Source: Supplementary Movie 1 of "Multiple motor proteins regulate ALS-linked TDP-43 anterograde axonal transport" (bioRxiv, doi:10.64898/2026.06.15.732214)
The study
The authors film fluorescently tagged TDP-43, an RNA-binding protein linked to ALS, in neurons derived from the H9 human embryonic stem cell line. They compare it with three known axonal cargoes (Rab5, synaptophysin and APP) and test which transport proteins it associates with.

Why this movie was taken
It is the TDP-43 example of the four cargo movies. Neurons with no disease mutation were transfected with a plasmid for TDP-43 with GFP at its C-terminus and filmed 48 h later, at day 40 in culture. Only neurites later found positive for the axonal marker pNFH were analysed. There is one panel, showing GFP signal in a false-colour scale (no key given; apparently blue dim, green to yellow bright). The methods say movies were oriented with the cell body to the left and the axon terminal to the right. Confocal, 63x objective, 4 frames per second for 60 s (240 frames). The red scale bar is 10 µm according to the file name; no clock is printed.

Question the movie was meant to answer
Do TDP-43 particles move in the axon, and if so, in which direction and how?

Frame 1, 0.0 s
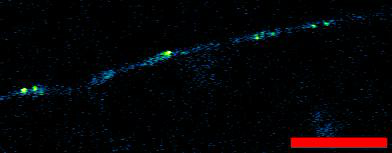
This neuron has carried TDP-43 out into its axon, where part of it is concentrated in a few discrete particles and the rest is spread thinly. TDP-43 is mostly nuclear and controls splicing, but work in other neurons shows that some of it leaves with bound mRNAs as ribonucleoprotein granules. Motors move these along axonal microtubules, whose plus ends point toward the terminal: kinesins drive outward travel and dynein drives return to the cell body. Such delivery is thought to supply distant sites with transcripts for local translation, and loss of nuclear TDP-43 and its cytoplasmic aggregation are hallmarks of ALS.

In the roughly 40 µm of axon in view, the TDP-43-GFP forms about seven bright spots: a pair nearest the cell body, one intense particle midway with a dimmer trail on its cell-body side, and two looser pairs toward the terminal. The weak signal between them is probably soluble protein or granules too small to resolve. Each spot could be a single granule, several close together, or an assembly favoured by overexpression, since the tagged protein comes from a plasmid.

One frame cannot separate cargo on motors from anchored or drifting material. Sustained directed runs would indicate motors; jitter around one place would suggest tethering or confinement.

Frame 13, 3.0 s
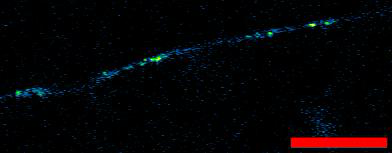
Over these three seconds the axon holds most of its TDP-43 in place, while the brightest particle shuttles over about a micrometre without committing to either direction. This midway particle shifts roughly 1 µm toward the cell body in the first second, hovers, edges back toward the terminal by 2.5 s, then returns. The axon itself is not sliding, because the most distal pair stays put throughout.

The first step, about 1 µm/s, is fast enough for dynein, but the reversals fit several causes: kinesin and dynein bound to one granule and alternating, a loose tether to microtubules or another organelle, or confined diffusion. Its uneven, changing shape also allows for neighbouring granules trading brightness, so its identity between frames is not certain.

The other clusters mostly flicker around their starting sites, probably with small movements and focus changes. No particle has yet made the long, sustained run that would clearly indicate motor transport.

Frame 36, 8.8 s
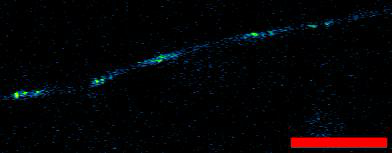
The axon keeps most of its TDP-43 at the same few sites, but it now also carries some across the bare stretch between the midway and inner distal clusters. A granule appears there at 5.5 s, beyond the midway cluster, and advances about 1.8 µm toward the terminal by 7.0 s (roughly 1.2 µm/s), a speed that suits kinesin. No bright TDP-43 lay on that stretch before, so neighbours brightening in turn explain it poorly. It is then lost for about 3 µm, and from 8.0 s a peak nears the inner distal cluster from the cell-body side, moving about 1.7 µm outward by 8.8 s. The bright spot there is therefore probably an arriving granule, perhaps the same one.

The midway particle steps about 1 µm toward the terminal by 4 s, holds for some 2 s, slips back, and ends drawn out along the axon, so several granules probably share this site.

The pair nearest the cell body closes to about 0.6 µm apart at 5.0 to 5.5 s, then spreads to roughly 2 µm, so neighbours there move independently of the axon. The most distal pair keeps its positions, so it is probably anchored; its late dimming may be focus.

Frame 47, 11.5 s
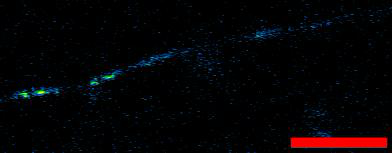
The axon now moves one TDP-43 granule right through a cluster that otherwise stays in place. The granule that neared the inner of the two distal clusters wavers by up to 1 µm until 9.5 s, then advances steadily about 2.1 µm toward the terminal by 11.3 s (roughly 1.2 µm/s). It passes the cluster's inner fixed site and draws close to the outer one, which does not move. A kinesin-driven run is the simplest reading: the peak shifts outward frame after frame, which suits directed transport better than diffusion or neighbours trading brightness. The earlier wavering could be a pause, a brief engagement of dynein, or granules too close to resolve.

By 11.5 s this cluster and the midway cluster have lost their bright cores, leaving diffuse signal along the axon. The sites nearer the cell body stay bright, so bleaching is unlikely; local defocus is the simplest explanation, and it hides where the travelling granule goes next.

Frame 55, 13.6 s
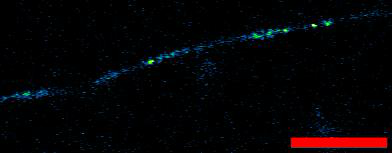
The axon has kept its TDP-43 granules at their distal sites: they reappear there, so the loss of bright cores at 11.5 s was most likely defocus rather than granules dispersing. The two most distal granules brighten about 1.4 µm apart, each close to its old place, which supports anchoring. Meanwhile the two sites nearest the cell body dim without TDP-43 visibly leaving them. This opposite change along the axon suggests a shifting focal plane, not cargo passing from one end to the other.

The next cluster inward still has its two fixed sites, and a third granule now emerges on their terminal side: it lies about 0.6 µm beyond the outer site at 13.1 s and more than 1 µm beyond it by 13.6 s. It is probably the granule that was advancing through this cluster at 11.3 s, now past the outer site and still heading outward at close to 1 µm/s, although defocus interrupts the track for nearly 2 s. The midway cluster's brightest point hops by about 1 µm without a continuous track, so a motor-driven run cannot be claimed there.

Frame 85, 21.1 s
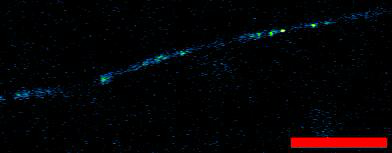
The axon holds most TDP-43 granules almost rigidly while one travels between them, so it is the granule that moves and not the axon. This granule, clear of the inner distal cluster, runs about 2 µm further toward the terminal between 13.8 and 16.3 s (roughly 0.8 µm/s). It stops about 1 µm short of the most distal pair and then comes back about 2 µm by 21.1 s, pausing near 18 to 20 s on the way. The two fixed sites of the cluster stay visible behind it throughout, so its path cannot be those neighbours brightening in turn. The outward run suits kinesin, and the pauses and return suit dynein taking over on the same granule, but the movie does not show the motors.

The two most distal granules stay within about 0.1 to 0.2 µm of the same places, about 1.5 µm apart, for all 7.5 s. Free granules would wander further, so these are probably tethered to cytoskeleton or an organelle.

The midway peak shifts about 1.7 µm outward between 14.8 and 17.3 s, then slips back by 19.4 s; brightness exchange remains an alternative there. The dimmed sites nearer the cell body brighten again in place by 17.3 s with no granule seen arriving, which favours refocusing over delivery.

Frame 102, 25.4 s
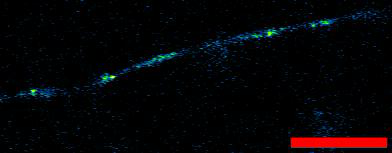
The axon brings its travelling TDP-43 granule back and appears to dock it at a fixed site. Just outside the inner distal cluster the granule dips to within 0.7 µm of the outer fixed site at 22.1 s, moves back out about 1.5 µm by 24.1 s, and then returns quickly, covering about 2 µm between 24.4 and 25.4 s to merge with that site. The stretch it leaves is empty, and at 24.6 s granule and fixed site are still separate, so this is movement and not a neighbour brightening. Repeated reversals fit kinesin and dynein alternating on one granule. The merged spot is brighter than the site was before, as expected if the two now lie together.

In the midway cluster a peak moves about 2.5 µm toward the cell body from 23.0 to 25.4 s (roughly 1 µm/s), leaving signal behind at the old place. A granule pulled out of the cluster by dynein is likely, although it fades at the end.

The most distal pair remains within about 0.3 µm of its sites, strengthening the case for anchoring. Nearest the cell body, a granule brightens about 1.3 µm terminal-ward of the earlier peak, beside it rather than by a visible move, so it was probably already there.

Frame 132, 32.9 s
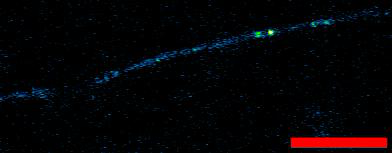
The axon now keeps the granule that had been travelling parked: the inner of the two distal clusters has settled. No TDP-43 roams the stretch just beyond it, where the granule moved back and forth until 25 s. Its outer site stays within about 0.3 µm for all 7.5 s and is clearly brighter than before the granule merged with it, while the most distal pair does not brighten. A focal shift alone would not be expected to brighten this one site so strongly, so the granule has probably docked, possibly on cytoskeleton or an organelle already holding TDP-43. The inner site, about 1.4 µm toward the cell body, flickers in place. The most distal pair also keeps its sites.

The midway cluster's peak wavers by less than 1 µm without a lasting direction. By 32.9 s this cluster and the two nearer the cell body have lost their bright cores, with no granule seen leaving. The haze beside the axon fades too, so a focal shift is likely.

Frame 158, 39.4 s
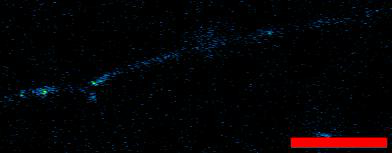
The axon shows a slow shift of TDP-43 toward the cell body, but it is probably the focal plane that moves. In the cluster next to the pair nearest the cell body, the peak drifts about 1.7 µm toward the cell body from 33.9 to 39.4 s (roughly 0.3 µm/s), slower than most of the travelling granule's earlier runs. At the end of it the outer member of the neighbouring pair shifts about 0.4 µm the other way, toward the terminal, so both peaks converge on the dim stretch of axon between them. Distal clusters fade at the same time. A focal plane moving toward that stretch would reveal granules on both flanks in turn, whereas dynein should not pull neighbours in opposite directions; a slow dynein-driven drift is still possible for the first part.

Elsewhere the granules stay put. The outer granule of the inner distal cluster keeps its place within about 0.4 µm even as it dims, which supports anchoring. A most distal granule reappears at its old site at 38.4 s. The midway granule holds until 36.2 s, then a peak appears about 0.4 µm outward and is lost by 39.4 s, with no departure seen. The clusters nearest the cell body regain bright cores, which argues that their loss at 32.9 s was mainly defocus, not bleaching.

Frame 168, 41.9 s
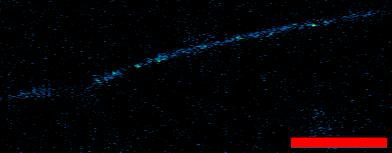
The axon's candidate return run does not continue: the TDP-43 peak beside the pair nearest the cell body stays put to 39.9 s and loses its core, and by 40.7 s the brightest signal there lies about 1.5 µm back toward the terminal. Faint spots then appear along that stretch, so the 33.9 to 39.4 s drift was more likely neighbouring granules coming into focus in turn than dynein pulling one.

Nearest the cell body, the peak holds until 40.2 s, then reappears about 2 µm closer to it at 40.7 s, where a granule already sat at 39.4 s, so this is probably brightness exchange.

By 41.9 s the middle and distal axon sharpens into a continuous thread with small new puncta, as the haze beside it fades and the proximal cores dim. The distal peak's outward shift of about 3 µm in the last half second would need roughly 6 µm/s, faster than kinesin usually moves, so refocusing onto other granules is likelier. The thread probably reflects soluble or finely dispersed TDP-43 between granules.

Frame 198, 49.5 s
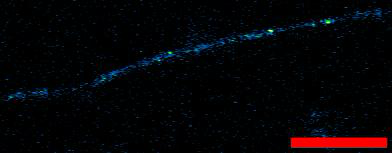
The axon still holds most of its TDP-43 at fixed addresses, and the distal granules now show this well. The most distal pair returns to its old 1.5 µm spacing, each member within about 0.2 µm of its site while their brightness alternates. The next cluster inward likewise keeps two sites about 1.6 µm apart. The lone distal spot at 41.9 s sits on the inner site of the most distal pair, so it was an anchored granule refocusing, not a new punctum or a fast run.

The axon beyond the most distal pair also brightens into a row of small puncta, clearest near 48 s, while the sites nearest the cell body fade. They come up in place, so the focal plane has probably tilted toward the terminal end and shows granules that were there all along.

In the stretch where a granule ran outward near 6 s, another peak advances about 1.7 µm toward the terminal between 46.9 and 48.5 s (roughly 1 µm/s) and is then lost. A second kinesin-driven granule is plausible, but the peak falters on the way and neighbouring signal flickers. Fainter peaks there from 44.4 to 46.4 s cannot be told from flicker. The midway peak holds until 46 s, then a neighbour about 1 µm outward brightens.

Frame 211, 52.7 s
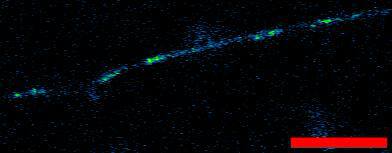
The axon now makes a short cell-body-directed shift of TDP-43 at its midway cluster. The peak moves about 1.1 µm between 49.5 and 50.5 s, hovers within about 0.3 µm until 52.2 s, then appears roughly 1 µm farther back at 52.7 s. This step, pause and step, at about 1 µm/s while moving, suits dynein pulling a granule that is intermittently held. However, dim signal already lay behind the peak and the cluster is elongated at the end, so the second step in particular could be a neighbour brightening.

The distal granules stay anchored. The inner cluster keeps its two sites about 1.5 µm apart, and the outermost granule disappears by 50.0 s but returns at 52.7 s within about 0.3 µm of its old place.

By 52.7 s the proximal, midway and distal clusters are bright together, in much the arrangement described at the start. The axon has therefore largely kept its TDP-43 sites for nearly a minute, even though one granule travelled among them earlier; none crosses between clusters here.

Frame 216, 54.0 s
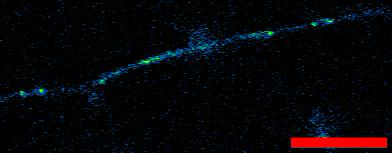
The axon keeps its TDP-43 in place over this second or so, and its paired granules take turns being bright rather than travelling. In the inner distal cluster both granules brighten by 53.2 s and stay within about 0.3 µm of their sites, before the inner one fades by 54.0 s. In the most distal pair, the inner, then the outer, then both members light up about 1.5 µm apart, which further supports tethering.

The midway cluster is less settled. Its brightest peak lies about 0.6 µm farther out at 53.2 s, then a peak steps back toward the cell body frame by frame, about 1.2 µm by 54.0 s (roughly 1.6 µm/s). Dynein could do this. However, only four frames cover the move, and a second peak flickers on its terminal side at 53.5 and 54.0 s, so neighbouring granules trading brightness are as likely.

Nearest the cell body, the pair alternates while keeping its spacing near 2 µm. Both members end about 0.5 µm nearer the terminal, possibly because neighbouring granules brighten or because that piece of axon shifted slightly. No granule leaves its cluster.

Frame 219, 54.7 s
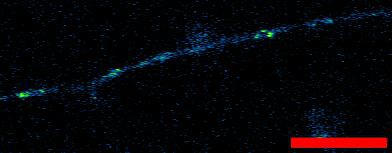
The axon keeps its TDP-43 at the same sites over this fraction of a second, though one cluster gives an apparent outward shift. Between the pair nearest the cell body and the midway cluster, the peak lies about 1.8 µm nearer the terminal within four successive frames. That is roughly 2.4 µm/s, possible only for a fast kinesin. A separate weaker spot already sat near the outer end at 54.0 and 54.2 s, so neighbouring granules brightening in turn is more likely than one travelling.

Nearest the cell body, the pair swaps which member is brighter while both stay within about 0.2 µm, a clear case of brightness exchange without movement. The outer granule of the inner distal cluster also holds within about 0.2 µm, and its inner neighbour brightens again over 1 µm away, so its fading at 54.0 s was not departure. The most distal pair dims in place. The midway cluster loses its core with no granule seen leaving, probably through defocus.

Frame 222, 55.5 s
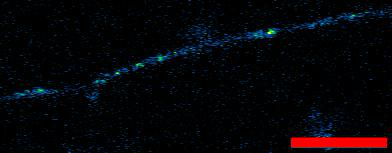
The axon does not carry the outward shift any further: the TDP-43 peak that seemed to run outward beside the pair nearest the cell body stays within about 0.5 µm of one place. By 55.5 s that stretch and the midway cluster resolve into a row of small puncta roughly 1.5 to 2.3 µm apart. So many appearing within half a second is hard to explain by transport. They were more likely already there and came into focus, which further weakens the fast-kinesin reading.

In the inner distal cluster, the outer granule keeps its site within about 0.3 µm, while its partner brightens about 1.4 µm away at 55.0 s and then fades, consistent with two separately held granules. Nearest the cell body, the pair swaps brightness again at a spacing near 2 µm.

A faint spot appears about 2.5 µm beyond the most distal pair as that pair fades. Dim signal lay there at 55.0 s, so focus or flicker is likelier than a granule leaving.

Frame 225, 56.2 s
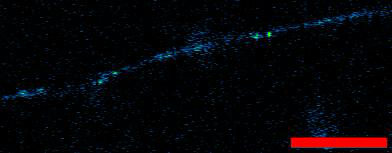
The axon still anchors its TDP-43: over less than a second, granules fade and reappear at the same sites without travelling. In the inner distal cluster, the outer granule stays within about 0.1 µm and its partner within about 0.5 µm, roughly 1.3 µm away. The inner member of the most distal pair brightens at its old site at 55.7 and 56.0 s, then fades. The faint spot beyond that pair also dims, which fits flicker or defocus better than a granule leaving.

Of the row of puncta that emerged at 55.5 s, the two nearest the cell body blur, then reappear by 56.2 s within about 0.2 µm. Such fidelity supports held granules moving in and out of focus. The midway peak holds its place until 56.0 s, then loses its core as signal strengthens over 3 µm outward. That would need more than 10 µm/s, too fast for kinesin, so a focal change is far likelier than transport.

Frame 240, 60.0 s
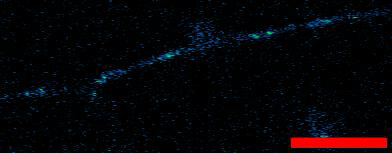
The axon ends the minute with its TDP-43 at the sites where most of it began, and no granule is clearly travelling. The midway cluster's brightest point hops between places up to about 2 µm apart, including steps toward the cell body by 57.7 s and outward by 58.0 s, and it loses its core at 58.2 s. No continuous track links these places, so several granules flickering in and out of focus explain it better than motors.

Elsewhere the granules appear held: the inner distal pair stays about 1.4 µm apart, each member re-forming within about 0.2 µm of its site, and two puncta beside the pair nearest the cell body reappear together at 58.7 s. In that pair the inner granule creeps about 0.4 µm toward the terminal while its partner stays, a shift small enough for a loose tether.

Over the minute, TDP-43 is mostly stationary or oscillating over 1 to 2 µm, but not wholly: one granule moved about 6 µm outward, turned, and docked again about 3.5 µm back. Dimmer runs are suggested elsewhere. Motors are the likeliest drivers at about 1 µm/s, but tug-of-war and tethering cannot be separated without perturbing motors or microtubules.

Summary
TDP-43 is mostly a nuclear RNA-binding protein, but this neuron also keeps it in its axon, as discrete puncta over a thin diffuse pool. In other neurons such puncta are RNA granules that move in both directions along axons. Here the axon held most of them: the most distal pair stayed about 1.5 µm apart to within about 0.1 to 0.2 µm while in focus, and the inner distal cluster kept two sites to 60.0 s, which suggests tethering. Against these fixed sites at least one granule travelled. It advanced through the inner distal cluster from 9.5 s, passed both fixed sites, and stopped short of the most distal pair at 16.3 s, about 6 µm on (roughly 0.9 µm/s). It then turned, moved back and forth, and merged at 25.4 s with the cluster's outer site, which became brighter and stayed so past 30 s. A dim spell at 11.5–13.1 s interrupts this track, so one granule is very likely but not certain. Cores elsewhere faded and re-formed in place (lost distally at 11.5 s, back by 13.6 s), and proximal and distal ends brightened in opposition, so focal shifts explain many apparent arrivals and departures.

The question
Yes: TDP-43 particles move in this axon, in both directions, but most are stationary or oscillate over 1 to 2 µm. The clearest mover ran toward the terminal at 9.5–16.3 s, then back about 3.5 µm by 25.4 s with pauses and reversals. Shorter likely runs went outward across the bare stretch beyond the midway cluster at 5.5–7.0 s (1.2 µm/s), and toward the cell body from the midway cluster at 23.0–25.4 s (1 µm/s). These speeds suit kinesin and dynein, but no motor is seen. The slow drift at 33.9–39.4 s and the midway changes after 56 s are better explained by focus and flicker. In rodent cortical neurons only about a fifth to a quarter of wild-type TDP-43 granules travel 10 µm or more in five minutes (PMC9133736), so a mostly still axon with few movers is not unusual. One axon in one minute cannot give a net direction; many axons, with motor inhibition, are needed.

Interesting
First, the travelling granule passed the outer fixed site on its way out, yet docked there on its return. The site may hold TDP-43 only when a granule arrives slowly, paused or dynein-driven. I am fairly sure of the movement and merging, but less sure of the docking, because two granules closer than the resolution limit would look the same. Photoactivating single granules, with fast z-stacks, would test it.

Second, granules re-form at the same places, often as neighbours 1.4 to 2 µm apart. RNA granules in other axons associate with late endosomes (PMC6333918) and stop on mitochondria (PMC5563073), so these are candidate docks. The persistence is firm, the partner a guess. Two-colour imaging with organelle markers, then microtubule or actin disruption, would test it.

Third, at a bend beyond the pair nearest the cell body, puncta sit beside a short side signal (39.4, 54.0 and 60.0 s). This could be a branch or filopodium; in frog retinal axons RNA granules dock where branches emerge (PMC5563073). My confidence is low, since a crossing neurite could look the same and the signal changes with focus. A membrane label, RNA imaging and a nascent-protein assay there would test it, with endogenously tagged TDP-43 to exclude overexpression effects.

